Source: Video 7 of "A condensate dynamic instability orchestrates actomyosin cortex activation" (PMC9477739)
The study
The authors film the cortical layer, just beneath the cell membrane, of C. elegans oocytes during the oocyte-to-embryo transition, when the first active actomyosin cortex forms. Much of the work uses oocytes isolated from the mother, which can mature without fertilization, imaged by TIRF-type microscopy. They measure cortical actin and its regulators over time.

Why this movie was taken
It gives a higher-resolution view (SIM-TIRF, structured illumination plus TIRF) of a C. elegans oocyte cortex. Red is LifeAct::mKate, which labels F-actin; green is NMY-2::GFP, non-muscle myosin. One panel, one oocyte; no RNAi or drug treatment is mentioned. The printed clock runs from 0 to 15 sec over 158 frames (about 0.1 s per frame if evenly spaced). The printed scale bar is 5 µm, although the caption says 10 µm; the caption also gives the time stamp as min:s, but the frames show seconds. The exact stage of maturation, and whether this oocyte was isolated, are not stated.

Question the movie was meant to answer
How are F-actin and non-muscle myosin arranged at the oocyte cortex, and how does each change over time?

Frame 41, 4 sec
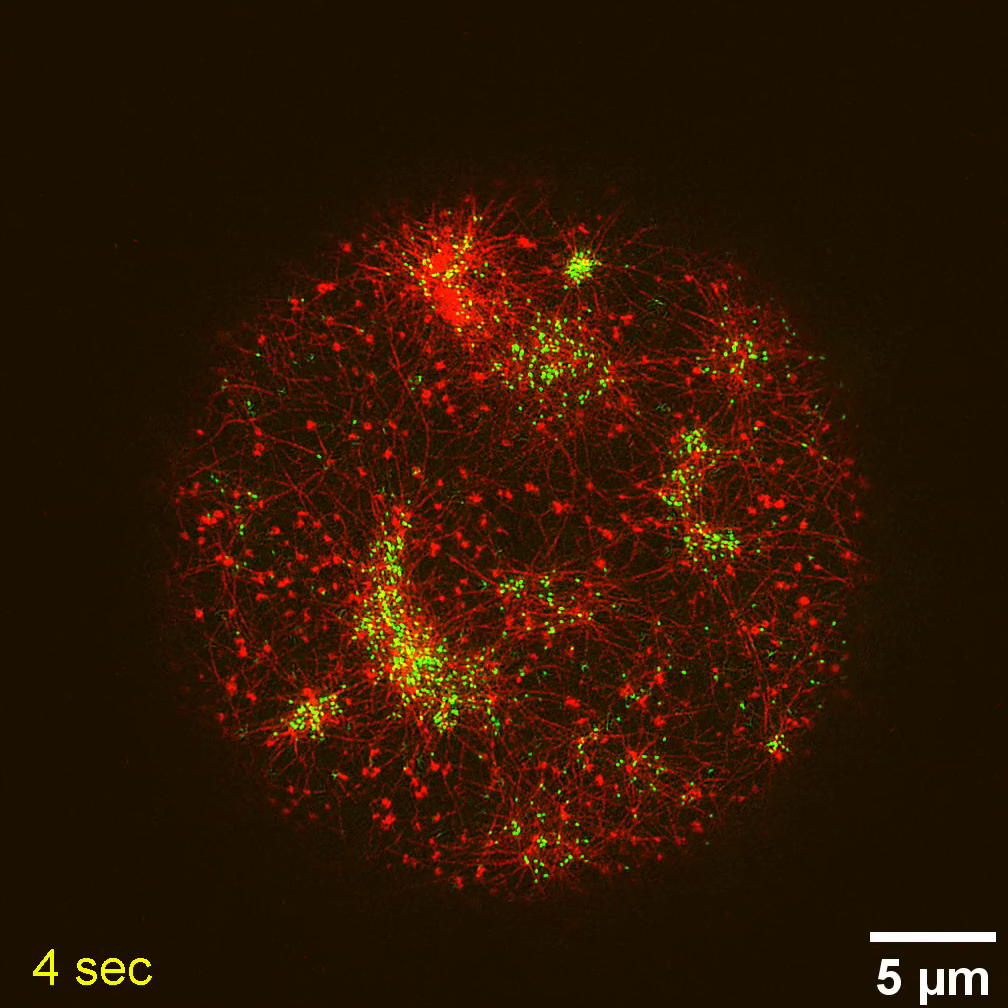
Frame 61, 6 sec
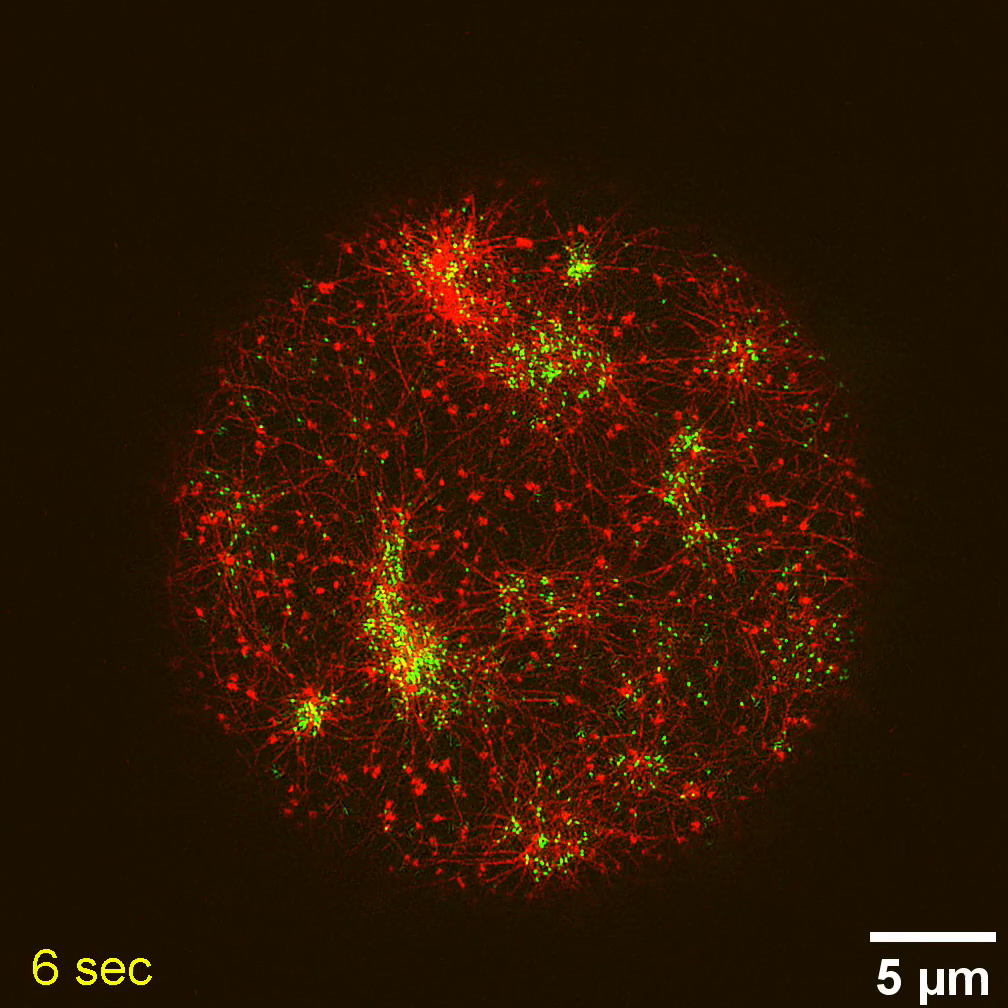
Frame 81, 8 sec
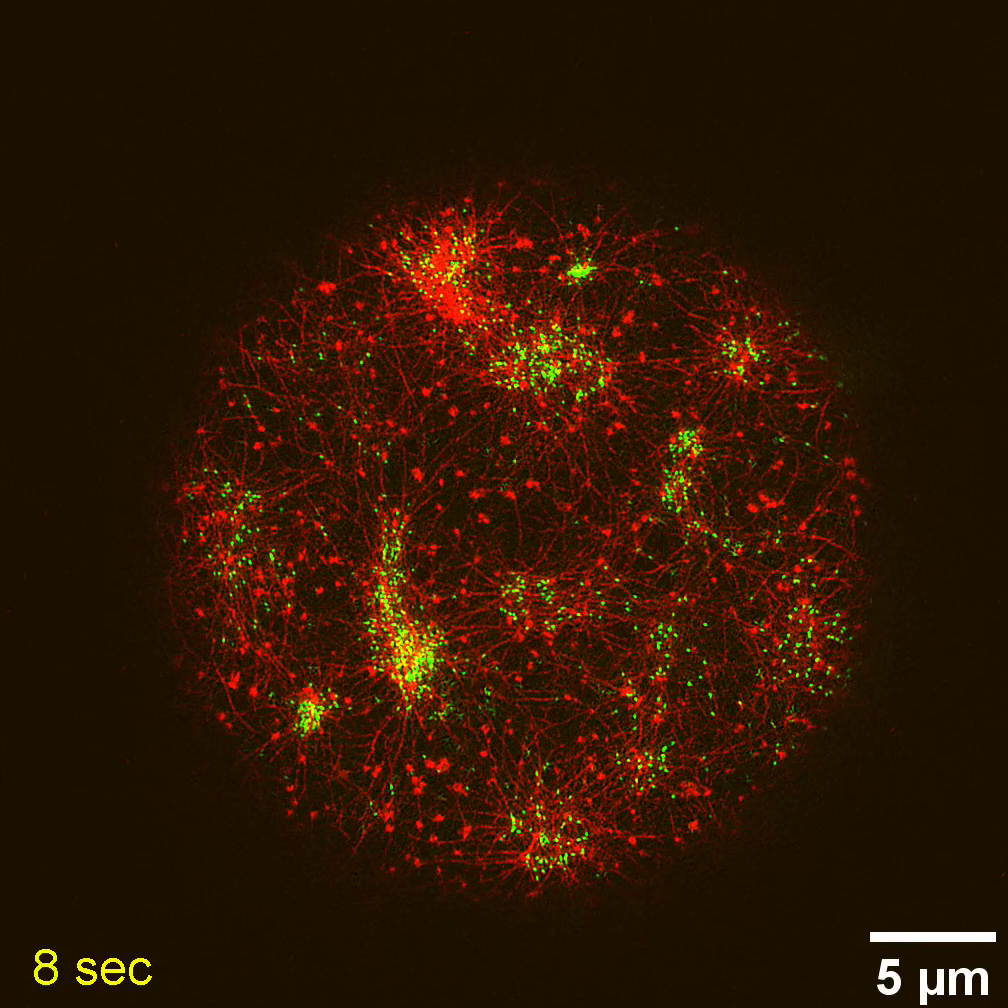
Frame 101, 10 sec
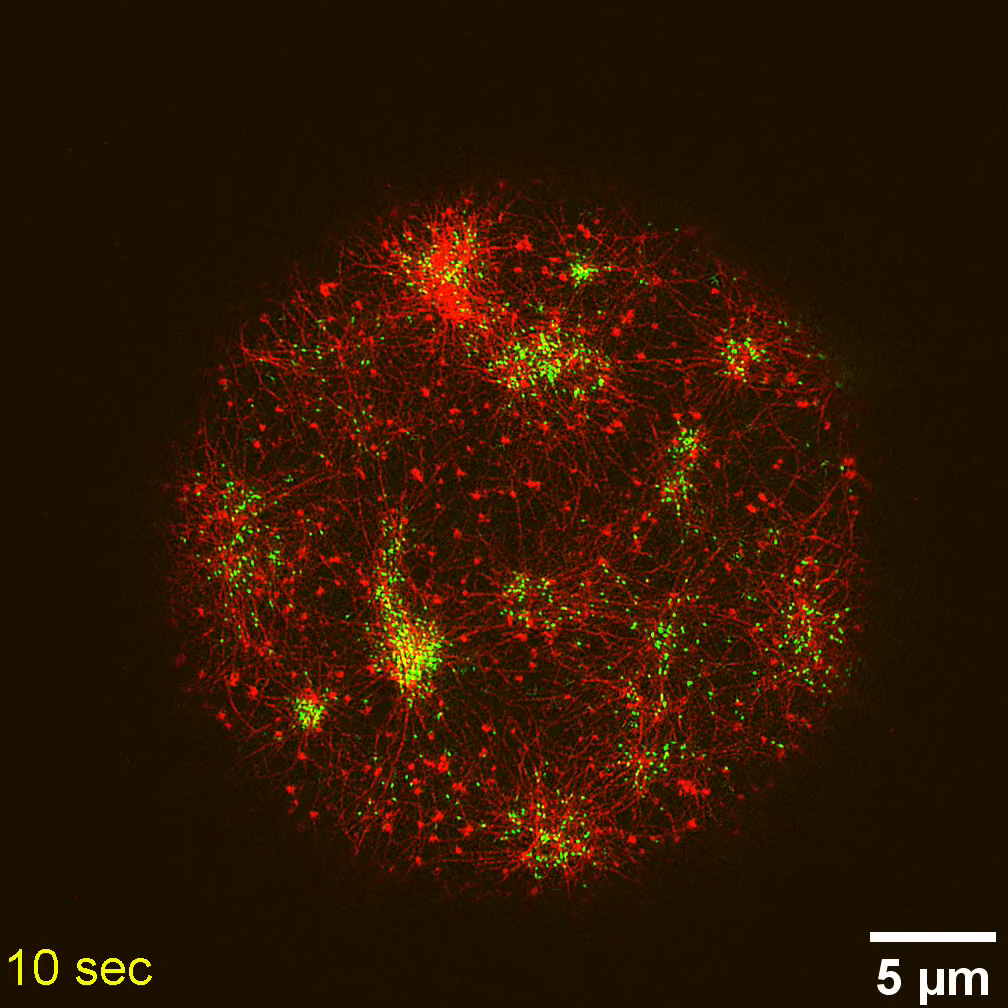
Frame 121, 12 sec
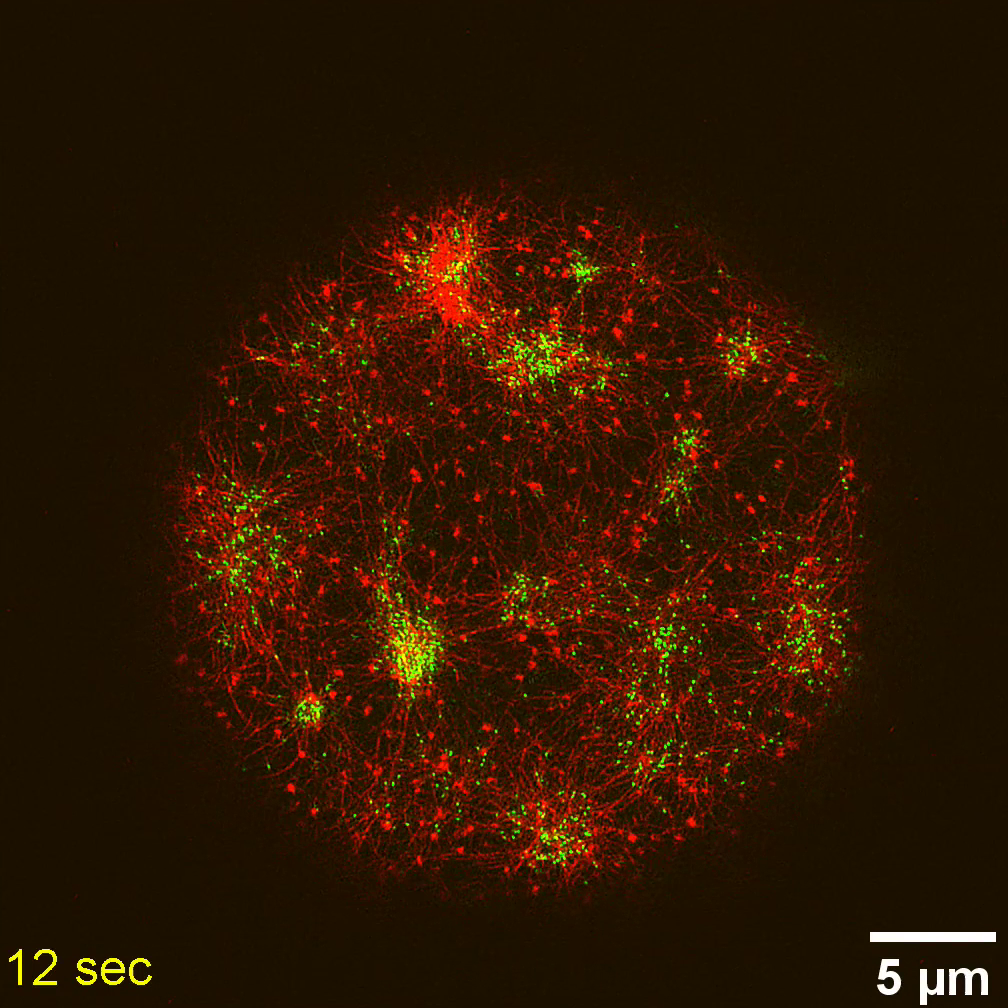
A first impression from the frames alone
New domains avoid just-vacated cortex, suggesting a local refractory period. Seen: after the hook empties, the cortex there and beside the core becomes a gap poor in both actin mesh and myosin through 15 s. New domains form instead at both side edges, below the arc, beside the lower-edge aster and toward the actin-dense patch, all formerly sparse in myosin. Established: excitable RhoA systems in embryos have delayed negative feedback, including F-actin-linked RhoGAP recruitment. Inference: a refractory state lasting at least several seconds would space domains and give the near-constant total myosin. Competition for a limited pool could also balance gains and losses, but would not by itself forbid re-use of the same site.

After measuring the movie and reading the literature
New myosin patches avoiding emptied cortex: chance suffices
In one worm egg cell, myosin patches dissolved in place and none of five new patches centred on freshly emptied ground, but that ground was only about 3-5% of the free surface, so chance alone explains the pattern and a local 'resting' state is neither shown nor excluded.

What this movie cannot do comes first: it has no RhoA or RhoGAP signal and lasts 15 s in one oocyte, so the cause of any avoidance is untested. A power check shows that halving the refill rate would be noticed only about one time in ten.

What is seen is turnover. At the cortex, myosin sits in patches of small particles on aster-like actin. A large hook shortens to one core, an arc on the right breaks up, and new patches grow at both side edges, below the arc and at the bottom. The sample does not drift and mean brightness is steady. The hook dissolves in place: its particles move at about 0.01-0.03 um/s, too slowly to be swept into the core. The emptied tail ends with a tenth of its particles and sparse actin.

The first reader inferred a refractory state. None of 5 new patch peaks lay on ground emptied by frame 61. But that ground was 3.5% of the free cortex, so five random patches would all miss it 84% of the time. By area, 10% of it refilled against 15% of matched never-occupied cortex; from frame 81, 10% against 10%. Rotating the emptied zones over the cell gave chance probabilities of 0.34 to 0.65. Myosin particles appeared there 30 times, with 33.6 expected. Against my reading, refill touched only 2 of 7 emptied patches, mostly at a rim beside a growing domain, and stricter thresholds gave less refill than matched cortex at all four start frames, though within the rotation null where tested.

Video 2 follows actin and myosin for 40 min. At contractile onset, emptied sites refill less than level-matched sites for 15-30 s (ratio 0.24), then more (1.5-1.7 at 60-180 s). Random movies with the same correlations give 0.48 (0.29-0.65), so most of the dip is momentum; the first bin lies just outside. Later, emptied sites tend to be re-used.

In what I read and viewed, the source paper studies actin/N-WASP condensates, not the return of myosin patches. Pulses that disperse and are followed elsewhere are described for the embryo (PMC9000090); zygote foci pulse every 30 s or so (PMC5354522); refractory trailing states belong to the standard picture of excitable waves (PMC9206115). What remains is one oocyte showing a known kind of turnover. Minutes-long recordings at 1 s or faster with RhoA and RGA-3/4 markers in several oocytes would decide it.

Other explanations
1. Local refractory state of several seconds from RhoA/F-actin/RhoGAP feedback (about 20% that a partial form exists here; mechanism untested). For: 0 of 5 new peaks on vacated ground; strict-threshold deficits; Video 2 at onset has a level-matched ratio of 0.24 (tile bootstrap 0.15-0.36) at 15-30 s and 0.67 at 30-60 s. Against: linear surrogates give 0.48 (0.29-0.65) and 0.86 (0.61-1.06), so only the first bin falls just outside ten surrogates; the late phase shows no deficit; main-movie deficits are within chance. Total exclusion is disfavoured at the looser threshold only, and there only by rim refill.
2. Momentum: a falling signal needs time to turn. For: surrogates show the same dip and rebound. Likely the main cause of the Video 2 dip.
3. Advection into the surviving core. Against: spot speeds too low.
4. Competition for a limited pool. Not testable: spot count rises, intensity uncalibrated.
5. Bleaching, focus or drift. Against: local gains and losses coexist with steady mean signal and 0.5 px or less drift.

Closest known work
Nearest opened: PMC9000090 (passages), a model of excitable RhoA-actomyosin cortex that describes localized pulses which disperse, 'followed by a new pulse elsewhere, as in the C. elegans embryo', citing Michaux 2018. Same behaviour; it is theory for the embryo. PMC5354522 (passages): zygote NMY-2 foci pulse with about 30 s period under a RhoA oscillator, and its nullclines do not support actin as a negative regulator of RhoA; embryo, not oocyte. PMC9206115 (passages): RGA-3/4 chases Rho waves and its introduction describes a refractory state behind excitable waves; frog and starfish. PMC6279378 (Michaux 2018) could not be opened, so it is a lead only and may contain the re-use test. Left as new: only that in-place turnover of this kind is visible in one maturing C. elegans oocyte; no refractory claim.

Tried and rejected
Spot tracking for inward dragging: too slow. Fixed-threshold, 3-frame look-ahead in Video 2: nearly no events. Unmatched Video 2 refill looked refractory at 30 s (0.0018 against 0.0108) but reversed at 120 s (0.209 against 0.153), and the dip shrank against surrogates after level matching. Mean-subtracted autocorrelation goes negative in Video 2, but finite windows force this; the raw one falls to 0.16 at 120-140 s and returns only to 0.21, no clear oscillation. Time-wrapped surrogates were too rough: the Video 2 onset ratio of 0.11 fell outside their 0.38-1.14, so they were replaced by mirrored ones. Core-only refill, excluding cortex near domains: too little area and no power.

